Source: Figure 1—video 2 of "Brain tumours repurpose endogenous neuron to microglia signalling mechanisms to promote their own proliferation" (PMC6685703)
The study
The authors make neural cells in the brain of living zebrafish larvae express human AKT1, an oncogene, so that they become pre-neoplastic, and study how microglia behave around them and what signals are involved.

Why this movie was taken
It is the AKT1 condition of the basic description of microglial behaviour; a companion movie shows control larvae whose neural cells express only RFP. Single panel, brain of an anaesthetised larva, about 5 days old (age given for the matching figure). Green: mpeg1:EGFP, labelling all macrophages including microglia. Red: tagRFP, marking neural cells that express AKT1 under the neural beta-tubulin promoter. A label naming the two colours is overlaid at times. Spinning disk confocal, 20x objective, z-steps 1.5–2 µm; whether each frame is a projection is not stated. One image every 2 min for about 3 h; clock printed in h:min:s. Scale bar 30 µm.

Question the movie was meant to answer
How do microglia behave over time in a brain containing AKT1-expressing neural cells, and how are the green and red cells positioned relative to each other?

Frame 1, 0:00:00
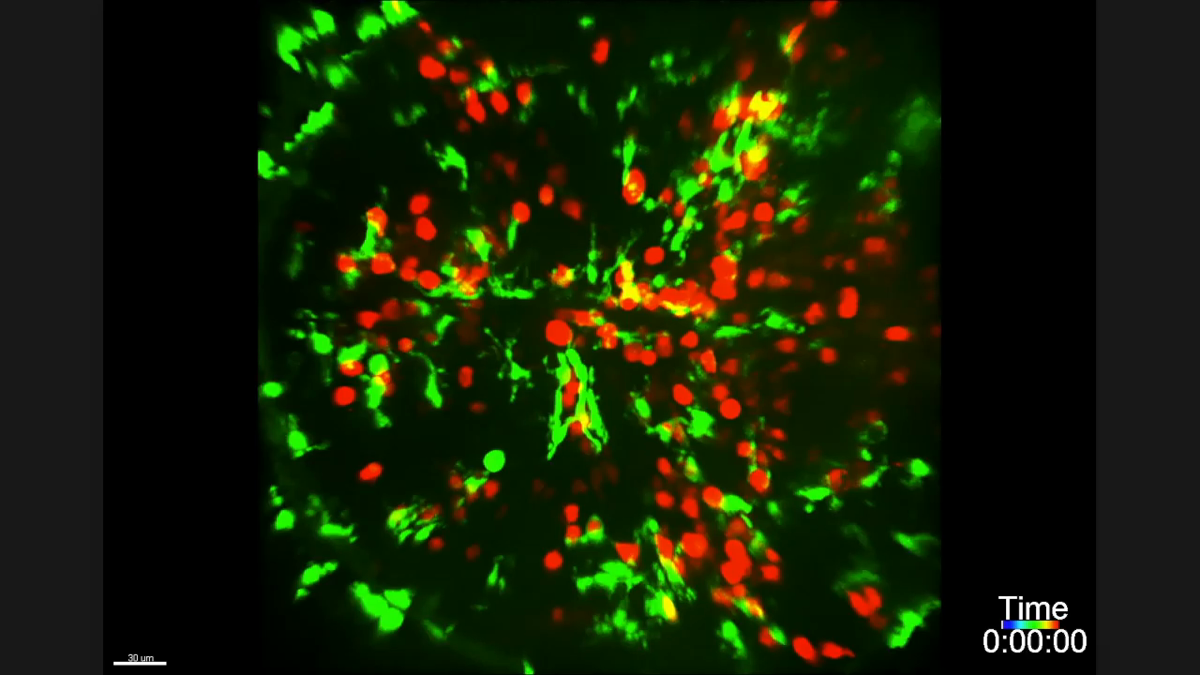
Microglia, the resident macrophages of the brain, share this larval tissue with neural cells driven toward a pre-neoplastic state by AKT1, a kinase that promotes growth and survival. In healthy larvae, microglia sweep the tissue with motile processes, follow cues such as nucleotides released by distressed cells, and engulf dying neurons. The experiment asks whether they treat living, oncogene-expressing neighbours as targets, as harmless, or as cells to stay beside.

At the start, the AKT1 cells are mostly rounded, smooth-edged bodies, scattered singly or in clusters, with few obvious fragments, so there is no sign of widespread death. The mpeg1-positive cells are numerous and varied. Some are branched, several are elongated, including a group drawn out alongside AKT1 cells near the centre, and one is almost spherical without visible processes. The compact cells at the edge of the field may be macrophages outside the brain tissue, since mpeg1 does not separate them from microglia.

Many microglia already lie against AKT1 cells, and the two signals overlap in places. That could mean close contact, engulfed material, or cells stacked in depth, and one frame cannot distinguish these. Whether contacts last, and whether microglia move between targets, needs time.

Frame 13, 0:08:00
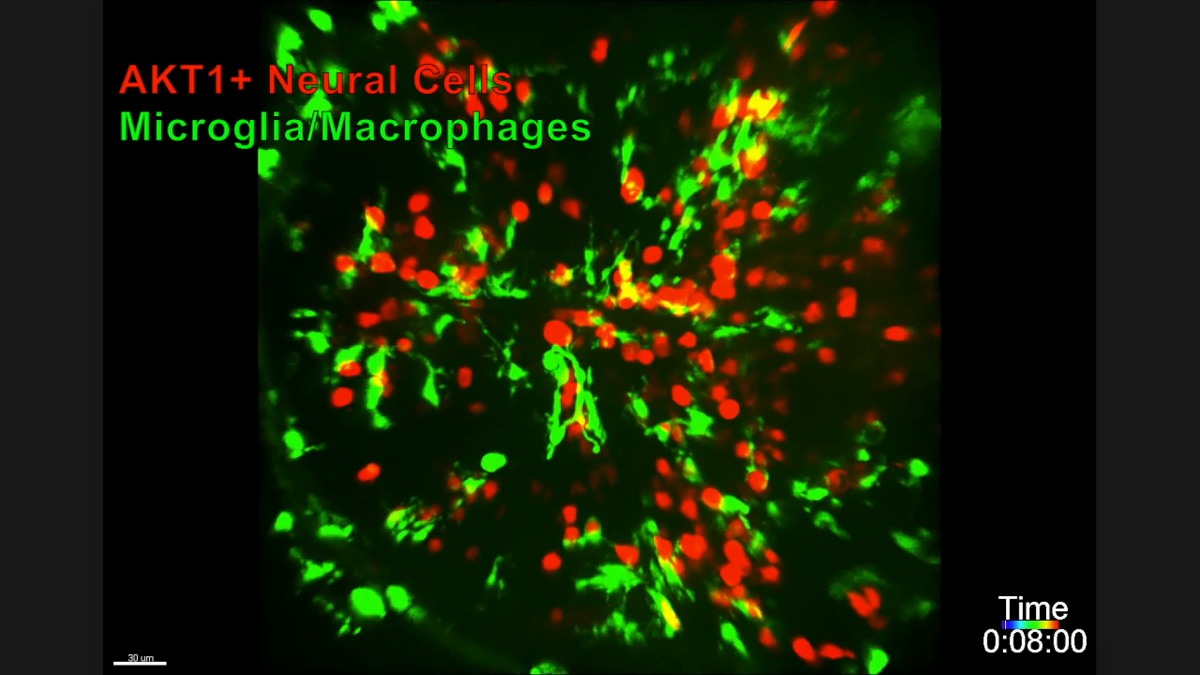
Over these eight minutes the microglia and macrophages remodel themselves while the AKT1 cells beside them stay put, keeping their rounded outlines and positions. This fits living tumour-precursor neighbours rather than dying prey. Many of the contacts seen at the start persist, including those in the dense clusters near the midline. Eight minutes of contact is longer than a brief touch, but still too short to show stable association.

In the central elongated group, one microglial cell forms a rounded, ring-like swelling at the end nearest a large AKT1 cell. It could be a phagocytic cup or vacuole, or simply a widened process tip. No tagRFP is clearly visible inside and the AKT1 cell remains whole, so engulfment is not shown.

The spherical cell becomes more oval, so it is not fixed in a rounded state. The largest changes are in cells at the field edge, which shorten, round up or leave view, probably as migrating macrophages, some perhaps outside the brain.

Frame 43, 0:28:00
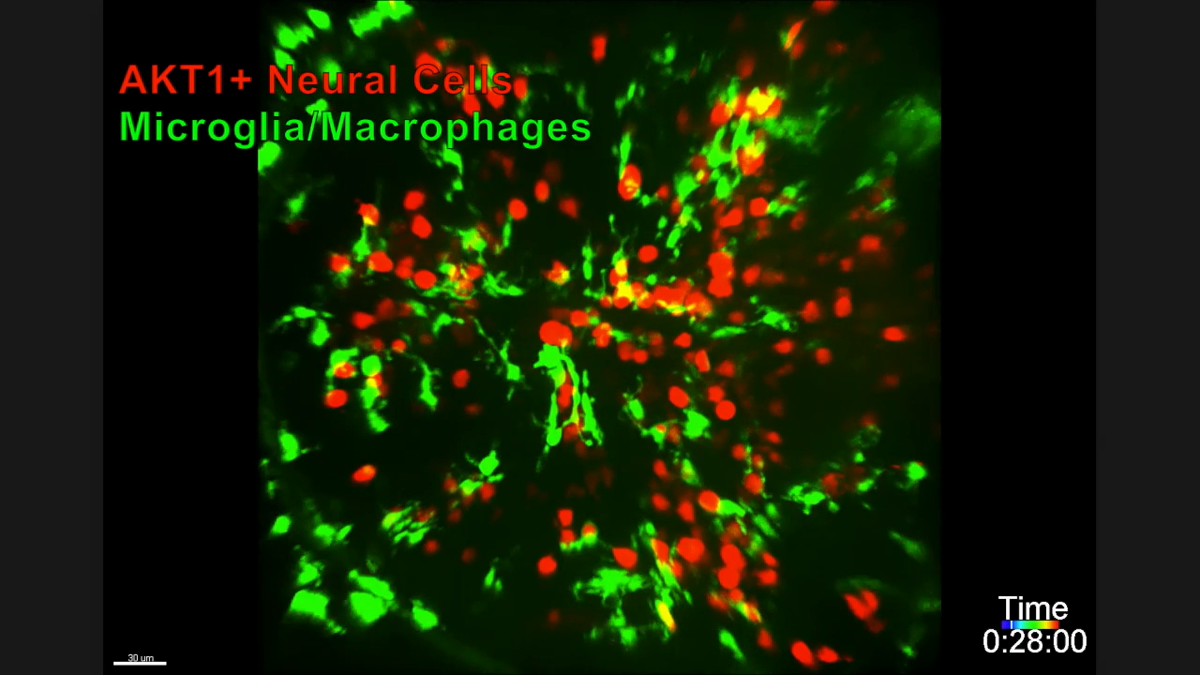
Microglia are changing shape around largely stationary AKT1 cells, mostly by extending and retracting processes with the cell body in place, which suggests local actin-driven surveillance. The formerly spherical cell shows this best: it first puts out a short projection toward a neighbouring microglia-AKT1 cluster, then by 0:28 bears several branched processes. Its rounded form was therefore a reversible state, not a sign of death.

In the central group, the ring-like swelling fills in, spreads into a sideways lobe and then partly retracts, while the large AKT1 cell beside it stays whole. A transient ruffle or widened tip now seems likelier than a lasting phagosome. The elongated cells keep their alignment with the AKT1 cells between them, so this association has lasted about half an hour.

Farther out, one microglial cell curves around much of an AKT1 cell's outline. That could be wrapping or early engulfment, but the AKT1 cell persists. Macrophages near the brain's edge move and regroup more freely, consistent with a separate, migratory population.

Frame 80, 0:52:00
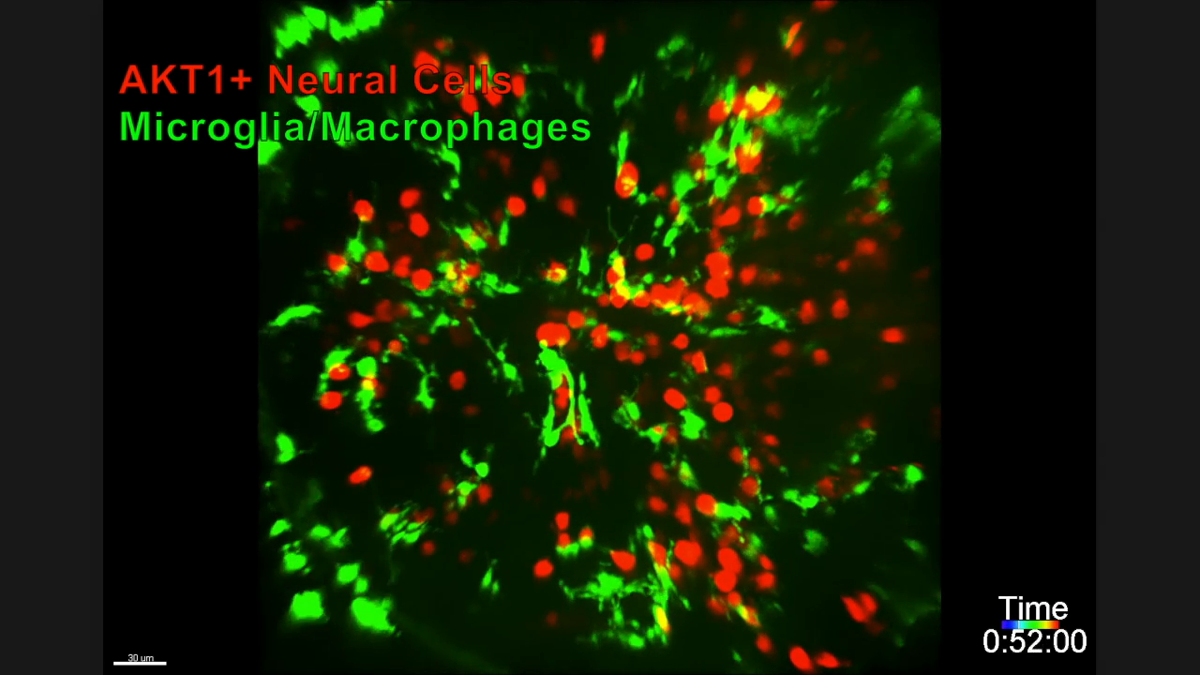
Microglia continue to probe from anchored positions, and their associations with AKT1 cells now last close to an hour. In the central group, the leading tip first sends its lobe sideways, briefly reaching toward a neighbouring microglial cell at about 0:34. It then withdraws and redirects onto the large AKT1 cell, where it ends as a narrow, knobbed contact. This switch within minutes suggests local actin-driven protrusion steered by short-range cues, though none is identified here. The elongated microglia still flank the AKT1 cells between them.

The once-spherical cell raises branched processes, then draws them into a hook and a rounded lobe while its body stays beside the same AKT1 cluster. The microglial cell curved around an AKT1 cell also remains there, and its partner is still intact after more than 20 minutes, making sustained contact or partial wrapping likelier than rapid engulfment.

Peripheral macrophages instead relocate and regroup, and one elongated cell disappears from view within a few minutes.

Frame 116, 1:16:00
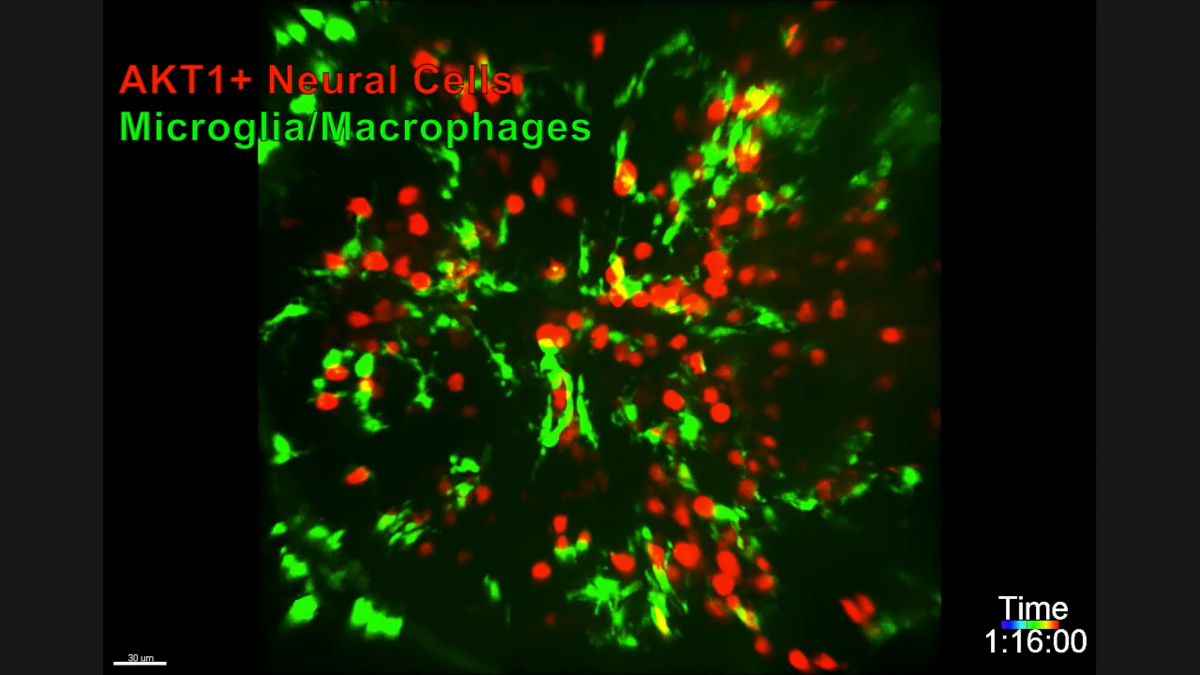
The microglial tip in the central group turns a narrow probe into a broad contact. Its small knob is still touching the large AKT1 cell at about 1:00. By 1:08 the end has spread into a cap overlapping that cell's near edge, and the cap is still there at 1:16. Such spreading probably reflects adhesion and local actin assembly after recognition. It could also be an early phagocytic cup, but the AKT1 cell remains whole and no tagRFP fragment is seen moving into the microglial cell. Overlap in depth could exaggerate the apparent contact area.

Farther back, the elongated microglia are remodelled around the smaller AKT1 cells they flank but do not leave them. The once-spherical cell extends a process, most clearly at 1:04, then shortens into several lobes beside the same cluster. Contacts here therefore last over an hour while the protrusions making them change within minutes, which favours sustained interaction over rapid clearance. Only the compact peripheral macrophages clearly relocate, regrouping repeatedly.

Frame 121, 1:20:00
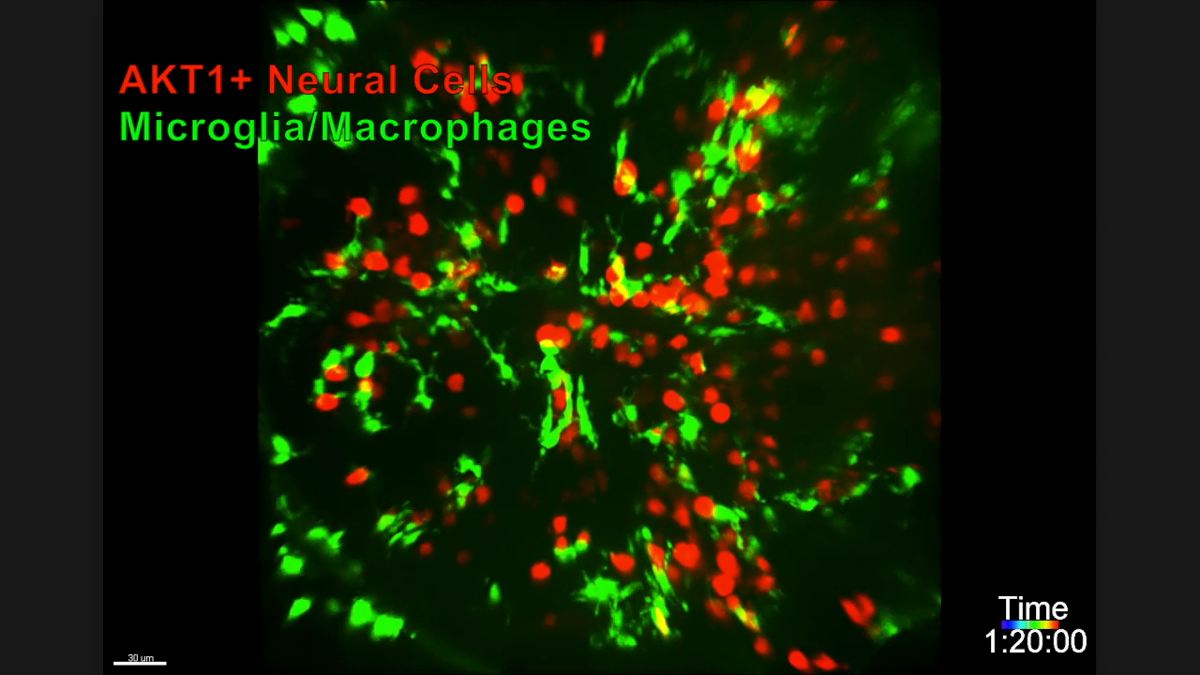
Microglia hold their contacts with AKT1 cells over these four minutes and make only small adjustments. In the central group, the cap stays against the near edge of the large AKT1 cell without advancing around it, and that cell keeps its outline. In younger zebrafish larvae, microglia make about ten attempts an hour on dying neurons and abort some 40% of them [PMC9674339], so a cup that neither closes nor withdraws over many minutes would be unusual. The pause slightly favours adhesion over engulfment, although slow or stalled uptake remains possible. The elongated microglia behind it still flank the smaller AKT1 cells.

The once-spherical microglial cell turns its flattened body into a more upright hook with a faint extension. It sits just above an AKT1 cluster in which a second, smaller microglial cell is lodged among the AKT1 cells. The resident cell hardly changes, so two neighbouring microglia differ in activity at the same cluster. The hook probably reflects renewed probing by cytoskeletal turnover.

Compact macrophages at the periphery again change shape and spacing, including two touching cells that become more distinct, consistent with their greater mobility.

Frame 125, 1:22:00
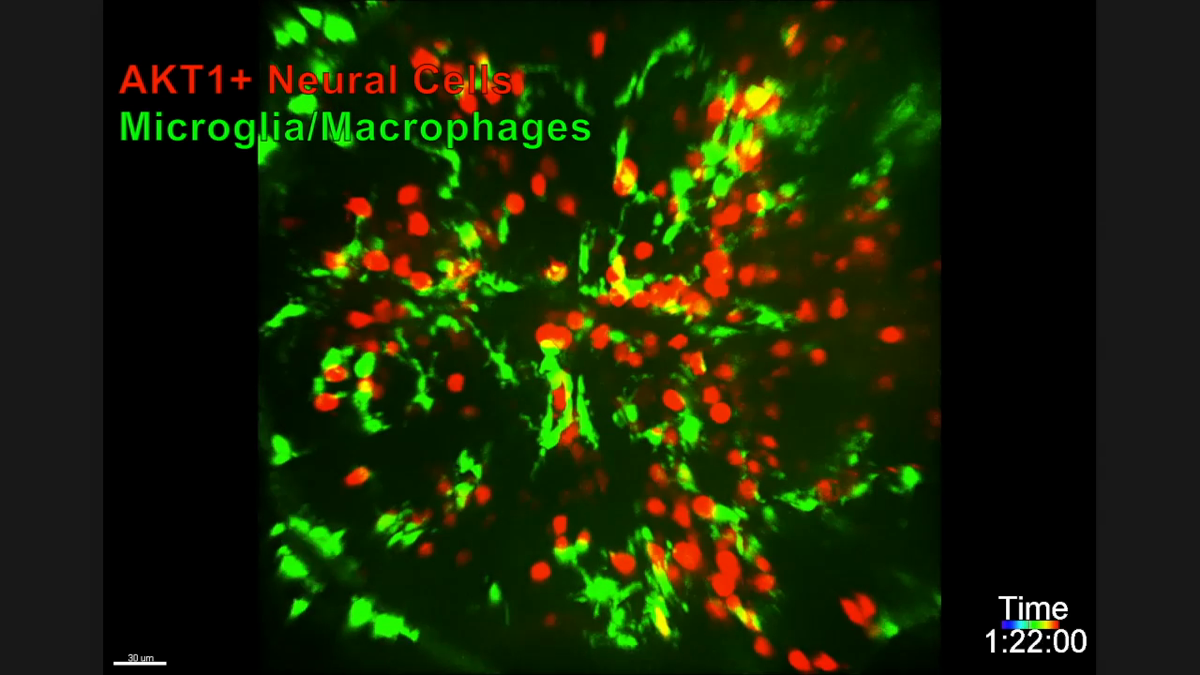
A microglial process crosses the space between two microglia within two minutes, the clearest change in this interval. At 1:20 a dark gap separates a star-shaped microglial cell farther back from another microglial cell lying against a group of AKT1 cells. By 1:22 a continuous thin process, roughly 15 µm long, joins them. The implied speed fits the microtubule-containing branches and faster actin filopodia measured in zebrafish microglia, about 6 and 12 µm per minute [PMC9674339]. Which of the two cells made it is not clear. The AKT1 cells at its far end are still bright and whole.

The whole field becomes about a quarter brighter in this frame. That can thicken outlines, but it would not produce an unbroken process where there was no signal.

Contacts otherwise hold. In the central group, the cap still rests on the near edge of the large AKT1 cell without advancing, and the elongated microglia still flank intact AKT1 cells. The once-spherical cell reshapes its hook above its cluster.

Compact peripheral macrophages seem to broaden and close gaps. Some of this is the brighter image, although one group is also joined by a newly visible elongated cell.

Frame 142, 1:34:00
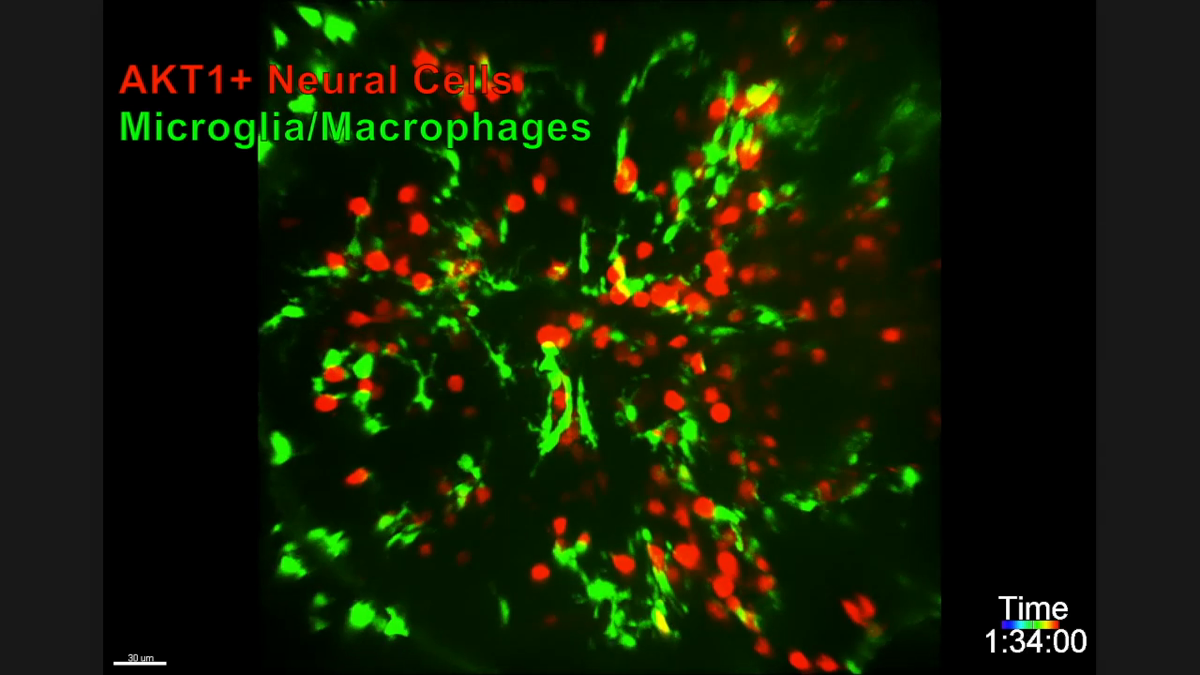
An AKT1 cell loses much of its tagRFP while a microglial cell lies against it, the first sign in this movie of possible clearance. It is one of the group joined by the new microglial process at 1:22. From 1:24 its signal falls, and by 1:34 it is down by about 40%, while separate dim AKT1 cells have lost only about 12% and its nearest neighbour stays bright. General fading therefore cannot explain it. Microglial signal covers its lower side, so early uptake or membrane failure with tagRFP leaking out are both possible. Sinking out of focus is less likely but not excluded. Dimming begins just after the process arrives, but timing alone does not show that contact caused it.

Elsewhere microglia keep their places. In the central group, the cap still touches the large AKT1 cell but is now somewhat smaller, and the region behind it forms a triangular lobe with a side spur. The cap has not advanced around that cell, which argues against engulfing it. The once-spherical cell raises a thin process at about 1:26, then withdraws it and lowers a foot toward an AKT1 cell at about 1:30.

Compact peripheral macrophages separate again, although part of this is the field returning to its dimmer level.

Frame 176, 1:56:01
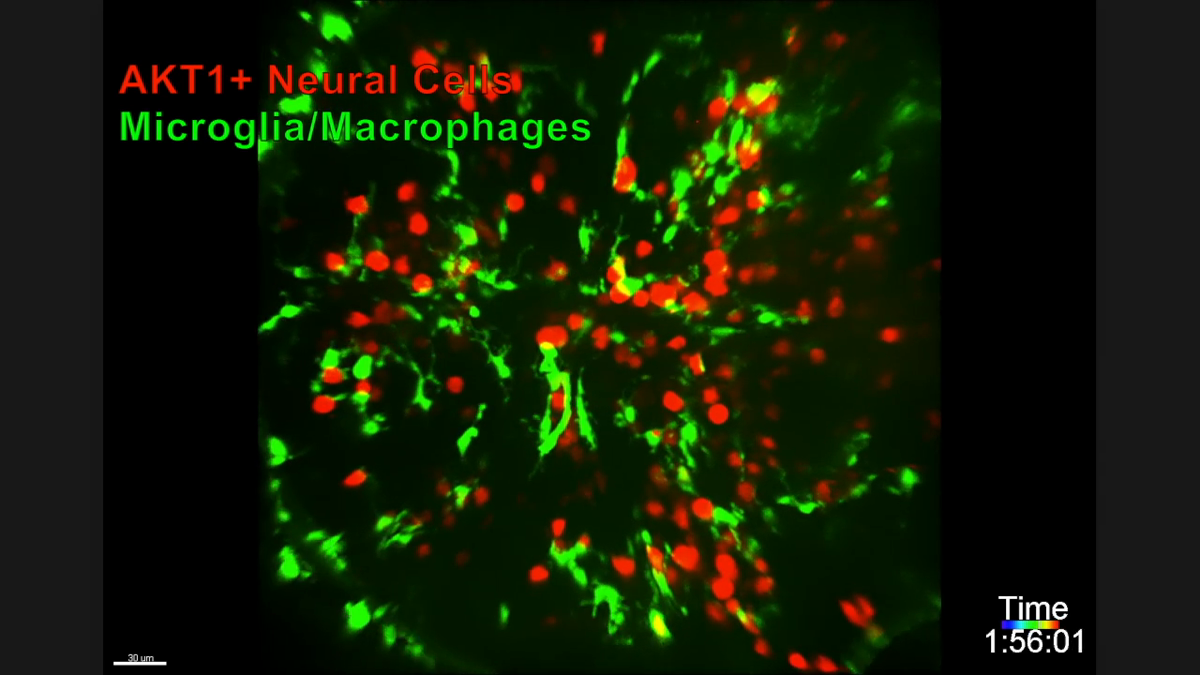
An AKT1 cell in the lateral cluster disappears between 1:54 and 1:56. It overlaps with thin microglial processes, turns mottled and loses about a quarter of its tagRFP over the last ten minutes, then drops to background in one interval while its neighbours stay unchanged. Such sudden loss suggests rupture or rapid removal of a failing cell. Transfer into a microglial cell is not seen, and AKT1 cells can therefore be lost as well as tolerated.

The AKT1 cell that began to dim around 1:24 remains faint. Its microglial neighbour separates from the star-shaped cell at about 1:44, keeps the thickened process, and extends a rim up one side of the faint cell by about 1:48, as partial wrapping would look.

At another cluster, the once-spherical microglial cell leaves. It is still in place at 1:40, is a separate elongated body by 1:42, and has moved about 13 µm by 1:44 before pausing and, by 1:56, extending a thin process farther away. The smaller microglial cell and the AKT1 cells stay behind, so departure does not require clearing them.

In the central group, the cap still rests on the intact large AKT1 cell after about 48 minutes, but covers roughly half its earliest area, a slow withdrawal rather than uptake. Peripheral macrophages continue to redistribute.

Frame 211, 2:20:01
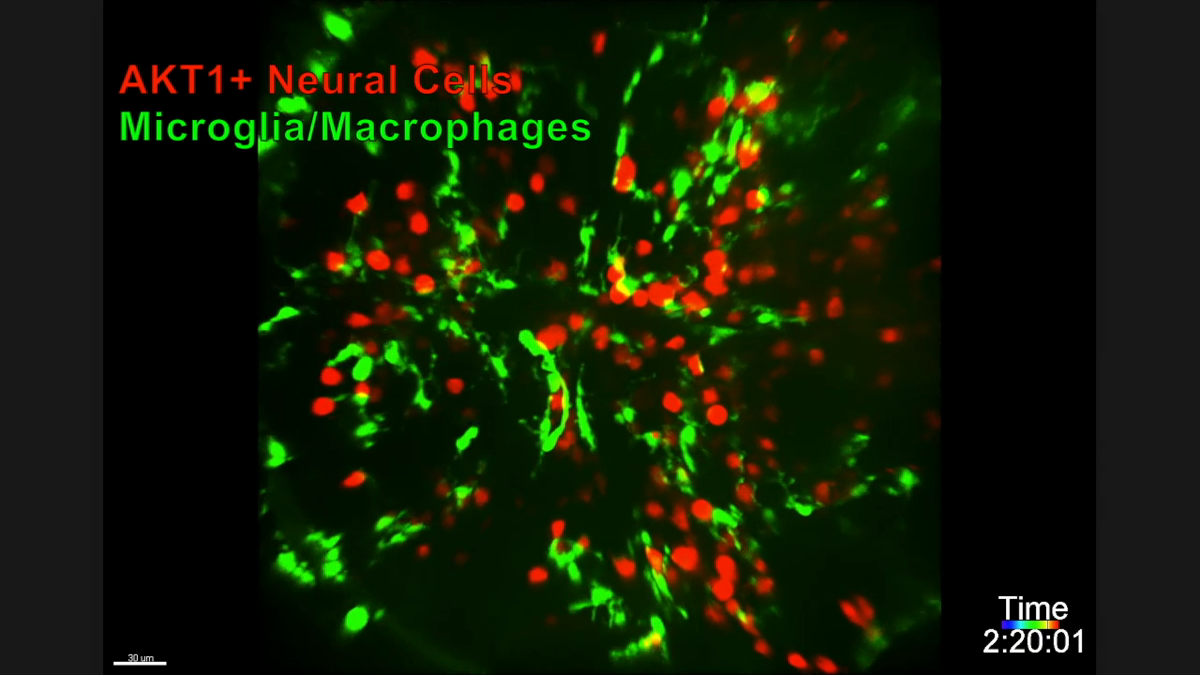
A microglial cell fills the place where the AKT1 cell of the lateral cluster vanished. Within four minutes of the loss, at about 2:00, ruffled mpeg1-positive branches spread through the vacated site, and by 2:20 they gather into a compact body. Attraction to nucleotides or membrane debris would explain this order, but no such signal is labelled and no tagRFP is seen inside. Nearby, the microglial cell that had curved around an AKT1 cell for well over an hour lets go between about 2:08 and 2:18. It draws up into an arch with little contact left, and the AKT1 cell is whole. Loss and release thus occur within one cluster.

In the central group, the tip slides off the large AKT1 cell it had capped for about 50 minutes. It pushes a lobe sideways from 2:00 and ends by 2:20 in a blunt tip about 15 µm away, the AKT1 cell still whole. The cap was a reversible contact. The elongated shafts behind still flank smaller AKT1 cells.

Near the edge of the field, an elongated mpeg1-positive cell with a tagRFP body within its outline throws out a long arm at 2:18-2:20, and the tagRFP body begins to shift with it. That suggests carried material rather than a neighbour lying above it.

